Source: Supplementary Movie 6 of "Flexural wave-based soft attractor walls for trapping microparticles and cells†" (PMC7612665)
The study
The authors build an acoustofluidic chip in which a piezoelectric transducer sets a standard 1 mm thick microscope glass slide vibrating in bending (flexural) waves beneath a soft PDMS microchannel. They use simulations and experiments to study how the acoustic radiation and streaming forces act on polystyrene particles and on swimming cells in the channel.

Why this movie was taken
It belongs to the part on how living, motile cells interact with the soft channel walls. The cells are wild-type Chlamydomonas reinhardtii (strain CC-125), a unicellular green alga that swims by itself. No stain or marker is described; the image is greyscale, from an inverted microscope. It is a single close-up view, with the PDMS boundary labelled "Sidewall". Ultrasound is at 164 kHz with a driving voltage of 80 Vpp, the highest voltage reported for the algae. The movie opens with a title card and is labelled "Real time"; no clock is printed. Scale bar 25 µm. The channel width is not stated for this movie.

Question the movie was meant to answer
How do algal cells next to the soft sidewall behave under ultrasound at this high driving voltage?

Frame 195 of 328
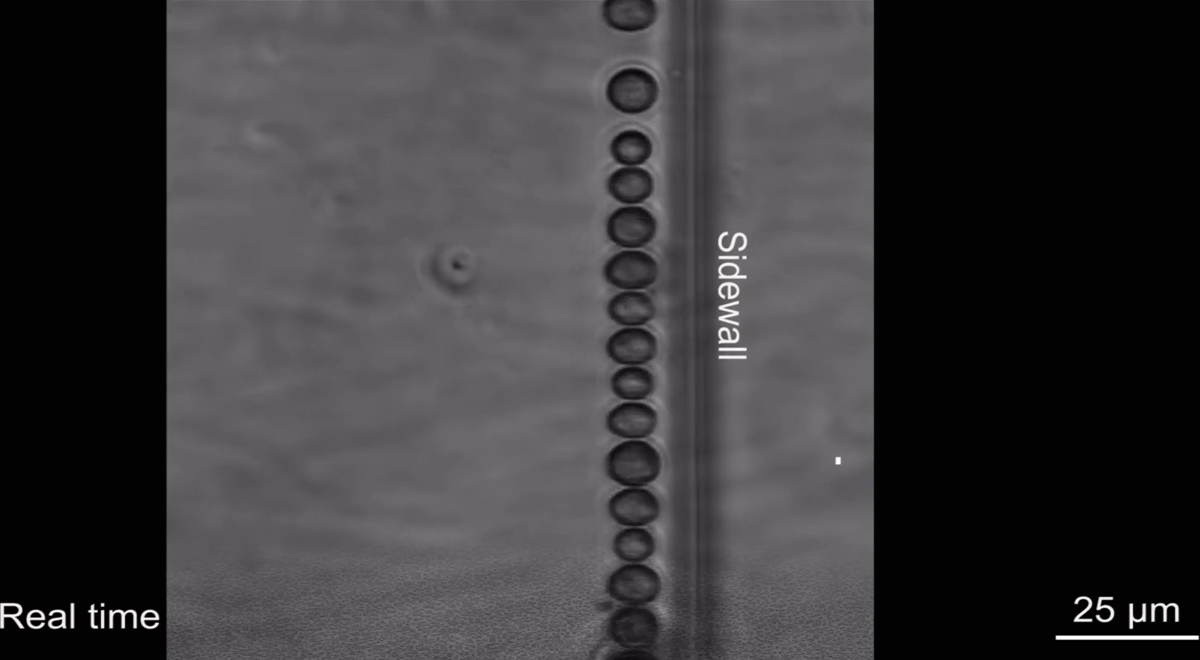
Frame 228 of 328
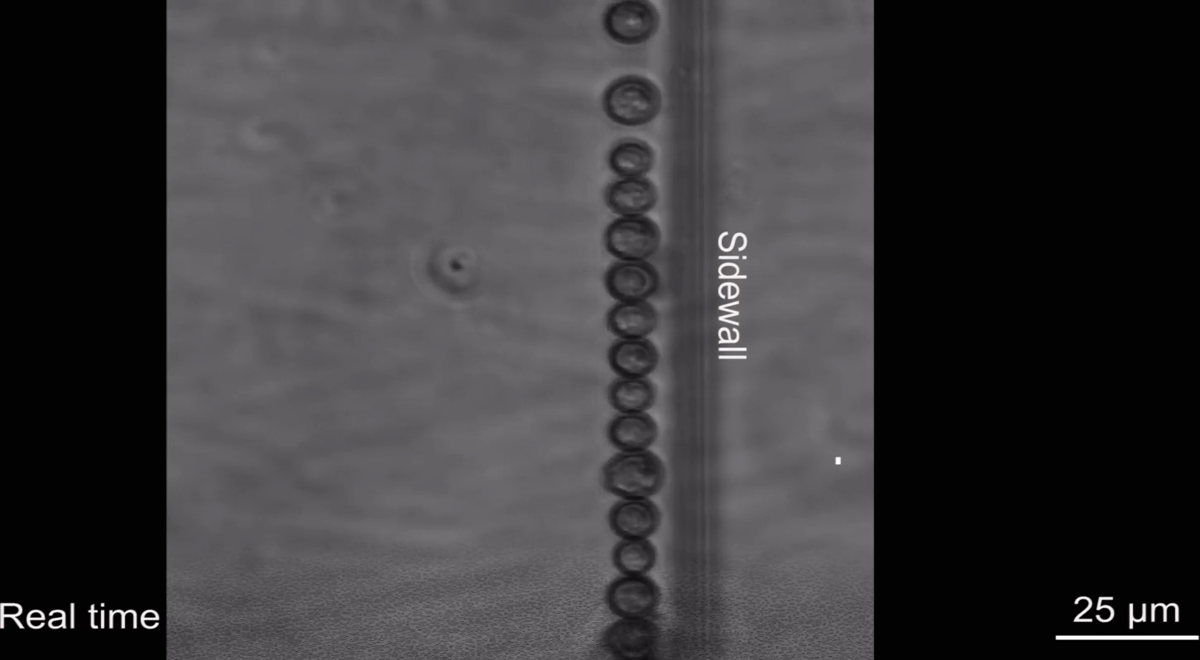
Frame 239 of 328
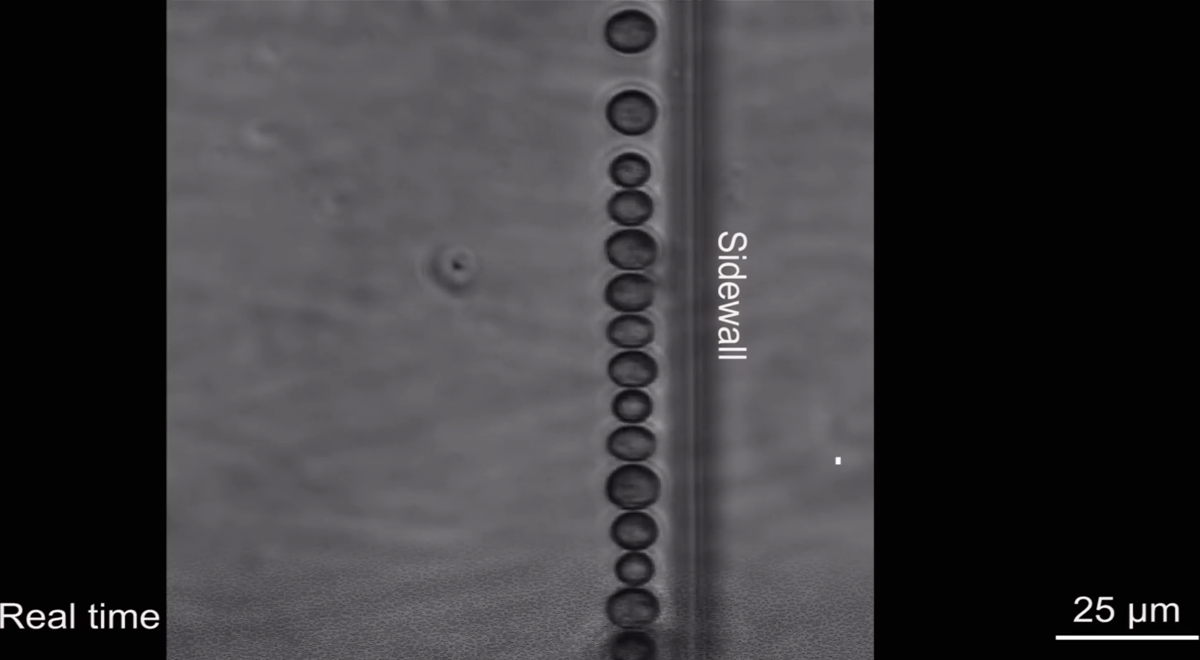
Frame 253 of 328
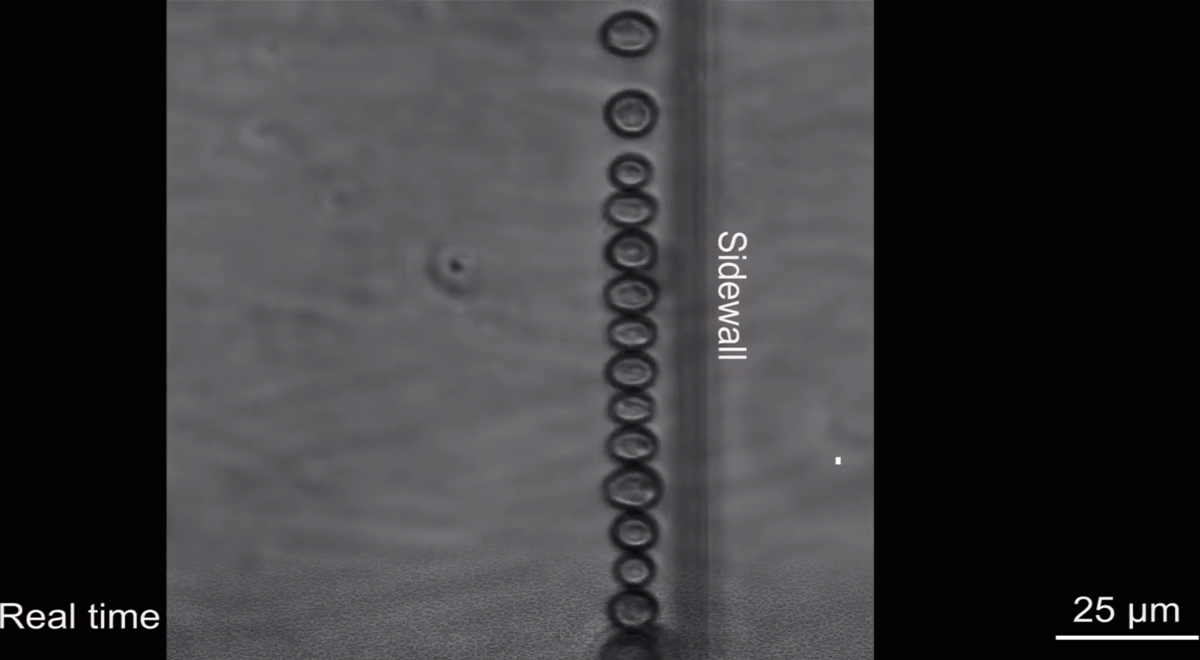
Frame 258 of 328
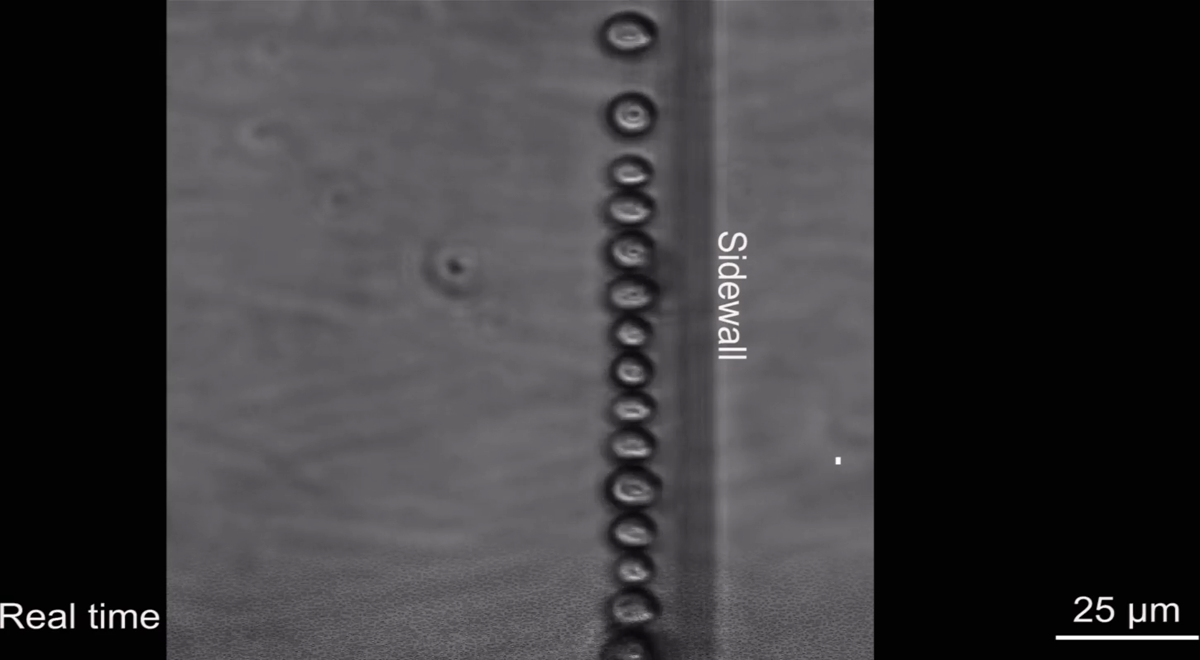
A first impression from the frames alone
The three-frame versus six-frame repeats may be one rotation speed, so the strongest evidence for different speeds needs rechecking. Recorded in the notes: the first cell is narrow every third frame, while the third and eighth regain their internal pattern about every six frames and lengthen twice in that time. Established geometry: a fore-aft similar outline repeats every half turn, but internal structure repeats every full turn. Inference: these cells could have the same apparent turning period, so the summary's statement that equal speeds cannot create this difference is too strong. Phase differences remain well supported. The matching three-frame outline return in several cells could mean a common rotation rate, or aliasing.

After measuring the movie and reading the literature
Neighbouring algae spin at different speeds, perhaps under-sampled
In one row of algae held at an ultrasound-driven channel wall, the first cell truly turns at a different speed from the third and eighth, but the camera may be too slow to show how fast any of them spin or whether they are speeding up or slowing down.

What cannot be settled comes first: there is no high-speed version of this movie and no stated camera rate or exposure, and no other opened movie resolves cells in a chain (0 of 3). True speed and direction are therefore inferred, not seen.

Algae pinned in a row beside a soft wall roll about an axis parallel to it. The first reader saw the first cell below the gap narrow every third frame, while the third and eighth recovered their pattern about every sixth, and asked whether all three might share one speed.

The repeats are real, with no duplicated frames. The one-speed reading fails its own test. After half a turn a rolling body should look mirrored. Three frames apart, the first cell matches directly (r=0.86) and not mirrored (-0.10). The third and eighth match mirrored (0.46, 0.31) and match directly only after six frames (0.63, 0.70); these values exceed shuffled frames. So three frames is an apparent full turn for one cell and half a turn for the other two. Cells with one true speed must show one apparent speed, so aliasing cannot rescue the idea. The third and eighth do share a rate, as do some other cells.

Aliasing could still change what the speeds are. All 13 of 13 apparent rates rise through the movie, slow ones slightly more than fast ones. If one factor scales every true speed, the early-to-late line must cross its own value at a whole number of turns per frame; it crosses at 1.08 (0.80-1.30). Taking true speed as one minus apparent fits with an error of 0.0061 turn per frame, an equal added rise 0.0129, and common scaling without aliasing 0.0667. The cells would then spin at roughly 21-29 turns per second and be slowing by 18%.

Several measurements weaken this. Two turns per frame fits nearly as well. Early frames fit aliased and added-rise models equally (11 of 13 cells each), and two cells there show an unexplained three-frame repeat. The paper's simulated streaming, for other conditions, peaks at 60-90 um/s, slower than the roughly 500 um/s rim speed this implies. A link between size and speed changed with the window and is not claimed. I give under-sampling 55%.

Cell rotation at 30-50 turns per second is known in acoustic devices, so such speeds would be ordinary. The paper says only that the cells rotate, with an arrow in Fig. 6e; its supplement adds nothing on rotation. The difference between the named cells stands. Its true size and sign need a faster camera.

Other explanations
1. One common rate for cells 1, 3 and 8, with outline and texture confused (first reader). For: outlines do repeat twice per turn; cells 3 and 8 do share a rate. Against: cell 1 texture returns unmirrored at three frames (0.86), cells 3 and 8 mirrored (0.46, 0.31). About 4%.
2. Different rates with no aliasing, all rising by a similar added amount. For: simplest reading; rim speeds closer to the paper's simulated streaming; early frames fit 11 of 13 cells, as well as the aliased reading does. Against: rms about twice that of 1 - apparent (0.0129 against 0.0061; 0.0086 against 0.0040) and slope below 1. No known cause for equal added speed, but a change in background rotation was not excluded. About 40%.
3. Duplicate or interpolated frames: no duplicates; cannot give different frequencies to different cells. About 1%.
4. Hand refocusing (near 165, 193, 250, 298): changes all cells together; spoils some windows but cannot give cell-specific rates. About 1%.
5. Cell 1 has half-turn symmetric texture and turns at 1/6: mirrored r=-0.10, no support. About 2%.

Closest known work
PMC7612665 (source, opened): reports that cells in this movie rotate; no rates.
PMC4814581 (opened by keyword), the nearest quantified work: microbubble-driven cell rotation measured with high-speed imaging, up to about 3,000 rpm (50 rev/s), rate varying as voltage to the power 2.1. Same kind of motion; different drive, no wall-held chain.
PMC6265899 (opened by keyword): diatoms rotated by acoustic streaming at oscillating microstructures, up to about 1800 rpm (30 rev/s). Shows such speeds are plausible.
PMC7720908 (abstract only): temporal aliasing in microscopy as a general problem.
Left as new: cell-by-cell apparent rates in one wall-held chain and a frame-rate caution for this movie. Searches covered titles and abstracts of open papers only.

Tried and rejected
- Outline widths: too noisy when focus changes.
- Ridge tracking: stuck at the low-frequency floor for cells 3, 4, 5, 11; discarded.
- Larger cells spin faster: first seen as rho=0.74 in 12 cells; dropped as a claim, because it varies by window and is mostly lost with the isolated cell.
- Early-frame test of aliasing: 11 of 13 for both models, no discrimination; only 5 of 13 early peaks are significant. The earlier agreement of cells 0, 1, 6, 7 (ratios 1.06-1.09) is therefore not evidence for aliasing.
- Middle window 262-284: only 7 of 13 significant, not used for the fit.
- Window pair 196-216 to 214-238: too small a change to fix the alias branch (fixed point CI -1.26 to 4.34).
- Cell 9 lies at the lower search limit in 196-216; without it, slope 0.859 and fixed point 1.21 (0.79-1.50).
- Direction of turning: not recoverable from projected images.

